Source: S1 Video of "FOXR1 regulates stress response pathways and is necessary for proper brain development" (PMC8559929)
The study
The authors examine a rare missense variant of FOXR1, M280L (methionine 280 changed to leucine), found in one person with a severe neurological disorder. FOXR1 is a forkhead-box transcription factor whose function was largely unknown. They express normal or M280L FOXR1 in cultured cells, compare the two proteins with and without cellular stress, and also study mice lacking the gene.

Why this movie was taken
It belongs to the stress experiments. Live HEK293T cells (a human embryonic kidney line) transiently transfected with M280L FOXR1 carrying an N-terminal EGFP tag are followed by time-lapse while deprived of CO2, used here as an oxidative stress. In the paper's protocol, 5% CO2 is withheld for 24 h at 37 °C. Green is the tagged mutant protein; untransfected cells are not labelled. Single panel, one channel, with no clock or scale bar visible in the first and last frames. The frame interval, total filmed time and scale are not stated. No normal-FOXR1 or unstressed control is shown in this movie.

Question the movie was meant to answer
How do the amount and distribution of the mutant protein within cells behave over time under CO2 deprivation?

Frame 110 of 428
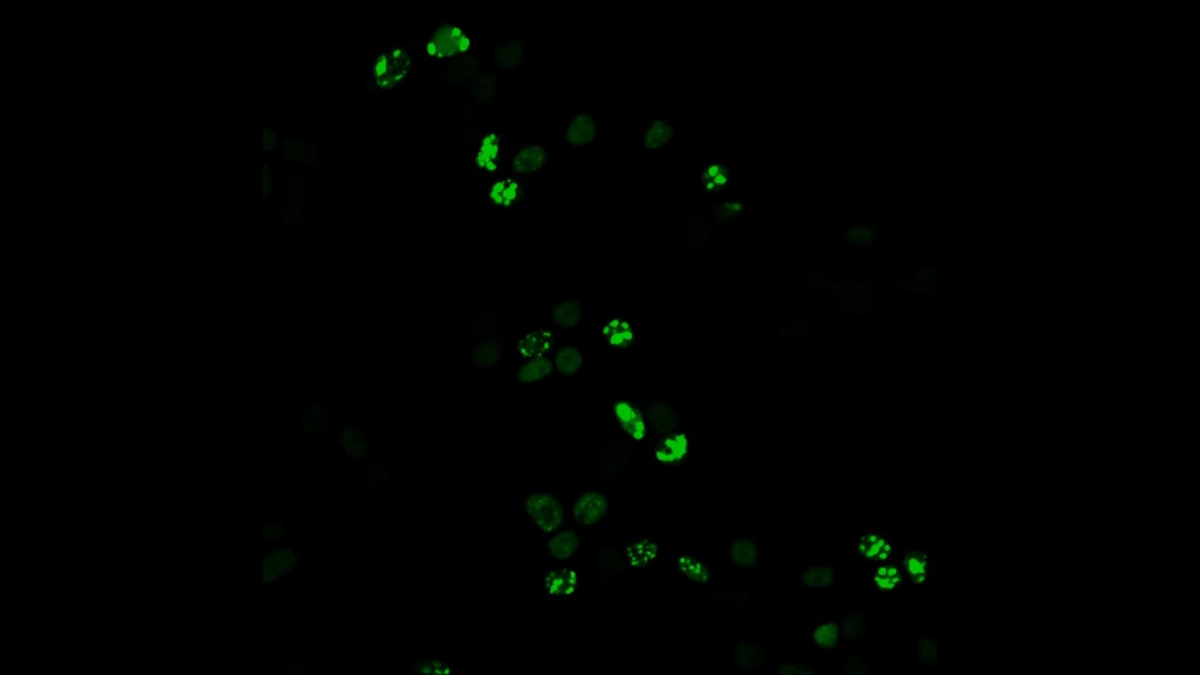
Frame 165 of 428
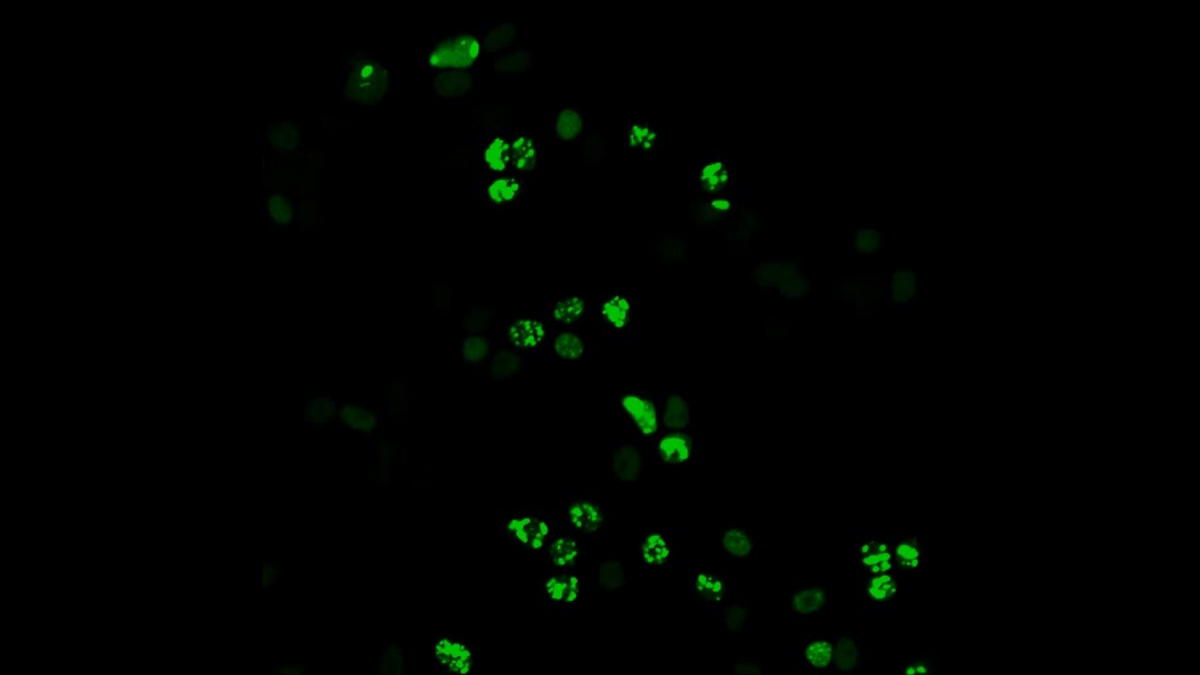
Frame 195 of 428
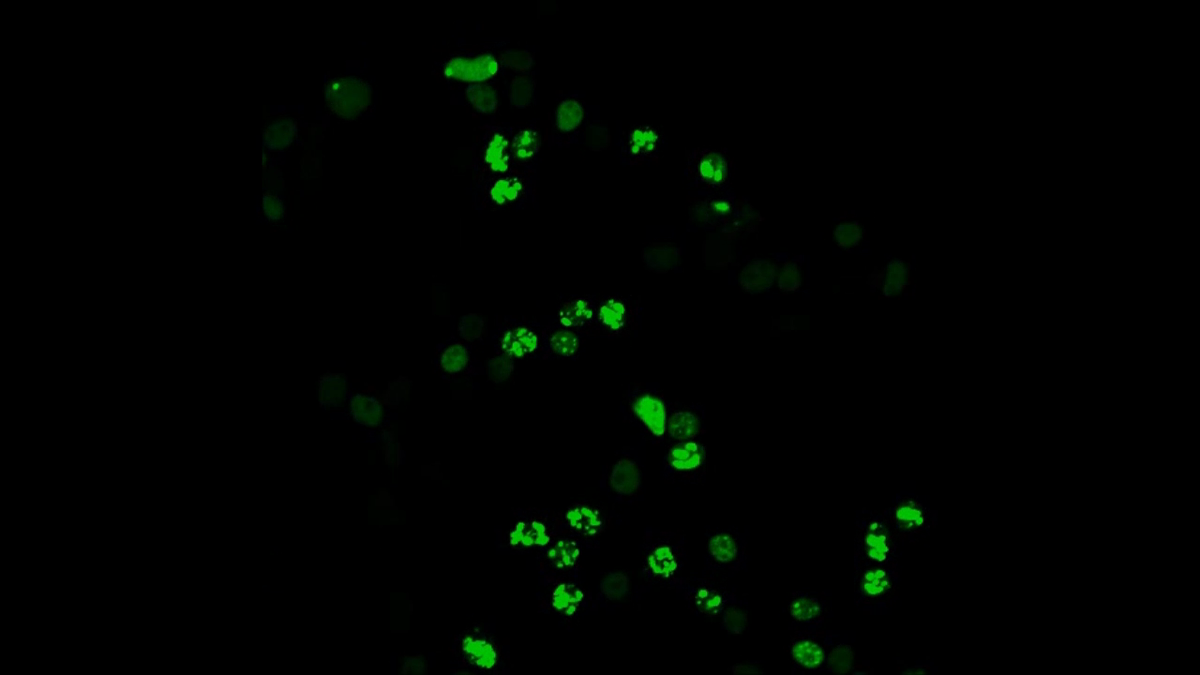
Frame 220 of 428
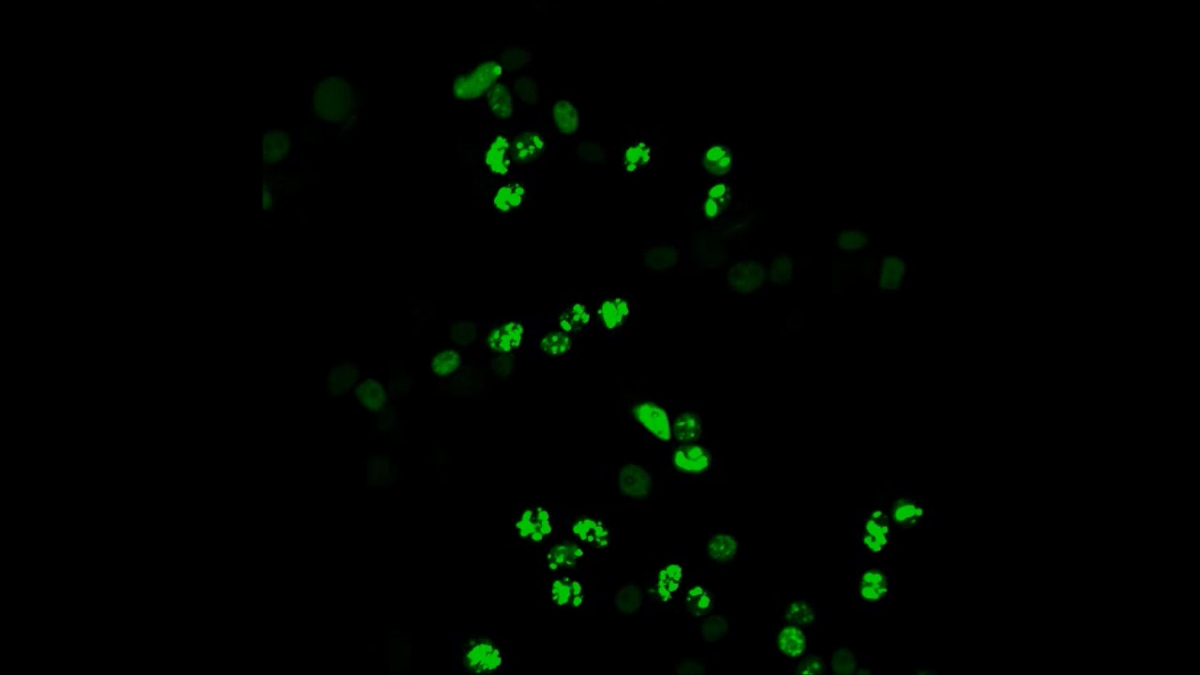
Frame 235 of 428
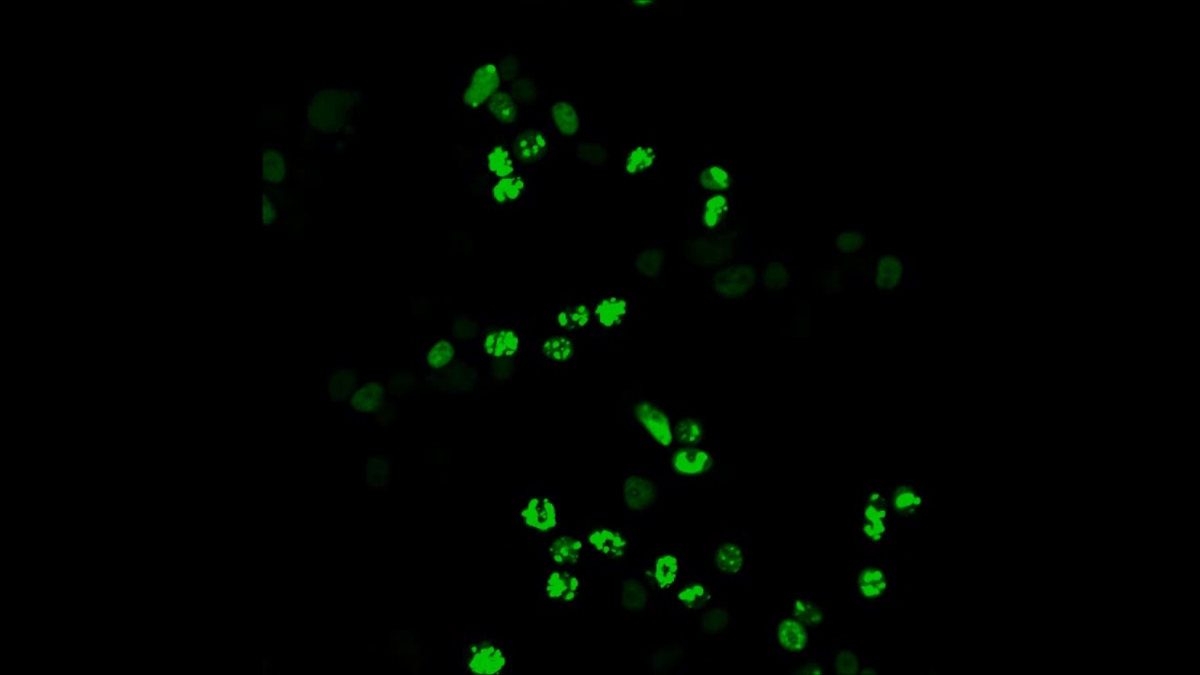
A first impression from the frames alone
Two kinds of clustered nucleus: those with a high dispersed pool tend to lose their clusters later. Frames: in the central cell and most lobed cells the space between lobes looks almost dark, and they stay clustered to the end. The top elongated nucleus and the two bright-pair nuclei instead show strong diffuse signal beside their bodies, and all three later lose much of their clustered signal. Established: a single condensing protein should have roughly the same dispersed level in every cell at saturation. Inference: nuclei differ in a second component, such as chaperones, DNA or RNA binding, or protein modification, which sets a higher soluble level and makes clusters less stable. The association rests on three cells and was noticed after the fact.

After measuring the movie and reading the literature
Some nuclei dissolve mutant FOXR1 clusters, others don't
In two cells of one movie the clumps of mutant FOXR1 melted back into an evenly spread nuclear signal brighter than the level at which clumps formed in other cells, but the spread-out signal did not sort cells into two kinds or predict which would lose their clumps.

The test the claim most needed came out against it. Across 19 tracked clustered nuclei, the dispersed mutant FOXR1 signal did not significantly predict later loss of bodies (rho -0.36, p 0.14 in growth), and without the three chosen cells nothing remains. A looser mask had given p 0.04 at peak, which the cleaner one did not reproduce. The levels form one range, not two groups. No second CO2 movie, z-stack, control or stain exists to test further.

The three histories themselves are real. The top elongated nucleus and the left member of the bright pair lose all clustered bodies; the right member keeps small ones. Only two of the three had a high dispersed level beforehand; the right member began ordinary and rose, so release from its bodies may supply its pool. Counter-examples run both ways: track 10 has a bright pool and keeps its body, while track 22 has a dim pool and loses most bright area. A top-left nucleus, dark around its body, also lost it, after its outline had vanished.

The part worth keeping is narrower. Just before clipped bodies appear, the dispersed level is 38-77 in 15 nuclei. In the two nuclei that dissolve fully it is 88 and 96-104 as bodies go, above all fifteen. Only the top nucleus can be compared with its own start (68-69), since the other had bodies from the first frames. Six other nuclei stay equally sharp and neighbours grow bodies at the same time, so focus or bleaching of the whole field is unlikely.

One fixed brightness threshold therefore does not describe all nuclei. A rise in effective solubility in those two is an inference. Against it, both nuclei shrink by about a third and their summed signal halves, so compaction or protein loss may contribute. The proposed cause, a second component such as a chaperone, binding partner or modification, is untested.

It did not repeat in the two PMA movies: two nuclei with bright pools kept their bodies in S2, and so did the S3 cell, under a different stress.

The paper cites this movie for increased aggregates and calls them insoluble, dynamic and fusing; no loss or dispersed-level measurement was seen. The nearest opened work treats unclamped dilute levels in mixed condensates; exchanging ataxin-1 bodies and uneven aggregate clearance are also known. What is left is a new example in two cells.

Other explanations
1. The dispersed level is partly a result of release from bodies (about 50%, compatible with the best reading). For: track 5 goes from 37-45 to 58-67, having started ordinary. Against as sole account: 4 and 13 are about 68-87 well before loss.
2. Net protein loss then shrinkage below saturation (about 25% as sole cause). For: summed signal halves in 4 and 13; both levels fall in track 22. Against: bodies in 4 and 13 go while the dispersed level is still 88-104.
3. Nuclear compaction, rounding or flattening, or bodies leaving the single plane (about 25%). For: area falls by about a third in 4 and 13, and no z-stack exists. Against: outline stays sharp, other nuclei stay in focus, and the even signal persists for many frames.
4. Glare or clipping creates the diffuse signal (about 10% for the named cells). For: a single plane with vertical blur unmeasured. Against: signal just outside nuclei is near zero and even signal outlasts the bodies.
5. Division, boundary loss or cell death. Likely for track 0 only: outline vanishes near f118, then a faint round shape of about 1300-1500 px. Not seen in the named cells.

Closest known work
Nearest opened: PMC8289413 (passages). Same: dilute level need not be clamped in multicomponent condensates; it cites Riback 2020 (not opened) for cells. Differs: modelling; no FOXR1 and no dissolution within one nucleus.
PMC2200796 (opened, passages): GFP-ataxin-1 nuclear bodies move, fuse, exchange with the free nuclear pool and redistribute at division. Differs: dispersed level not tied to later loss.
PMC6994494 (opened, passages): polyQ-ataxin-1 droplets whose exchange slows under oxidative stress. Differs: stress enlarges and slows bodies.
PMC11648907 (opened, passages): proteasome clears agDD-GFP aggregates in some cells more than others, depending on burden. Differs: engineered cytoplasmic protein.
PMC3011017 (opened, passages): soluble and inclusion huntingtin fragment; link not seen in passages read.
PMC13012725, PMC10055258 (abstracts only): supersaturation in cells. PMC12149149 (abstract only): Foxr1 knockout.
Left as new: dissolution of M280L FOXR1 bodies in 2 nuclei at dispersed levels above the formation range.

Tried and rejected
- Tests the claim needs that cannot be run here: unsaturated z-stacks, a second CO2-deprivation movie, an unstressed or wild-type movie, and stains for HSP70, ubiquitin or stress markers.
- The first draft said bodies in both tracks 4 and 13 vanished above their own formation level; track 4 has bodies from the first frames, so this is testable only for 13. Replaced by a field-wide formation range on one metric.
- Early dispersed measures were contaminated by neighbours and rims; replaced.
- A check's p 0.04 at peak was not kept because the cleaner mask gave p 0.13.
- Retention depends strongly on when area peaks (rho 0.90): late bodies have little time to be lost. Only seven nuclei peak before f300, too few for a test.
- Tracks 24, 25, 31, 32, 41, 49, 52, 57 were left out of the a check test (short, edge, merged or late); 41 was used for formation level only.
- Some windows of tracks 4, 5 and 13 rest on 1-4 measurements or touch neighbours (13 after f300), and were not relied on.

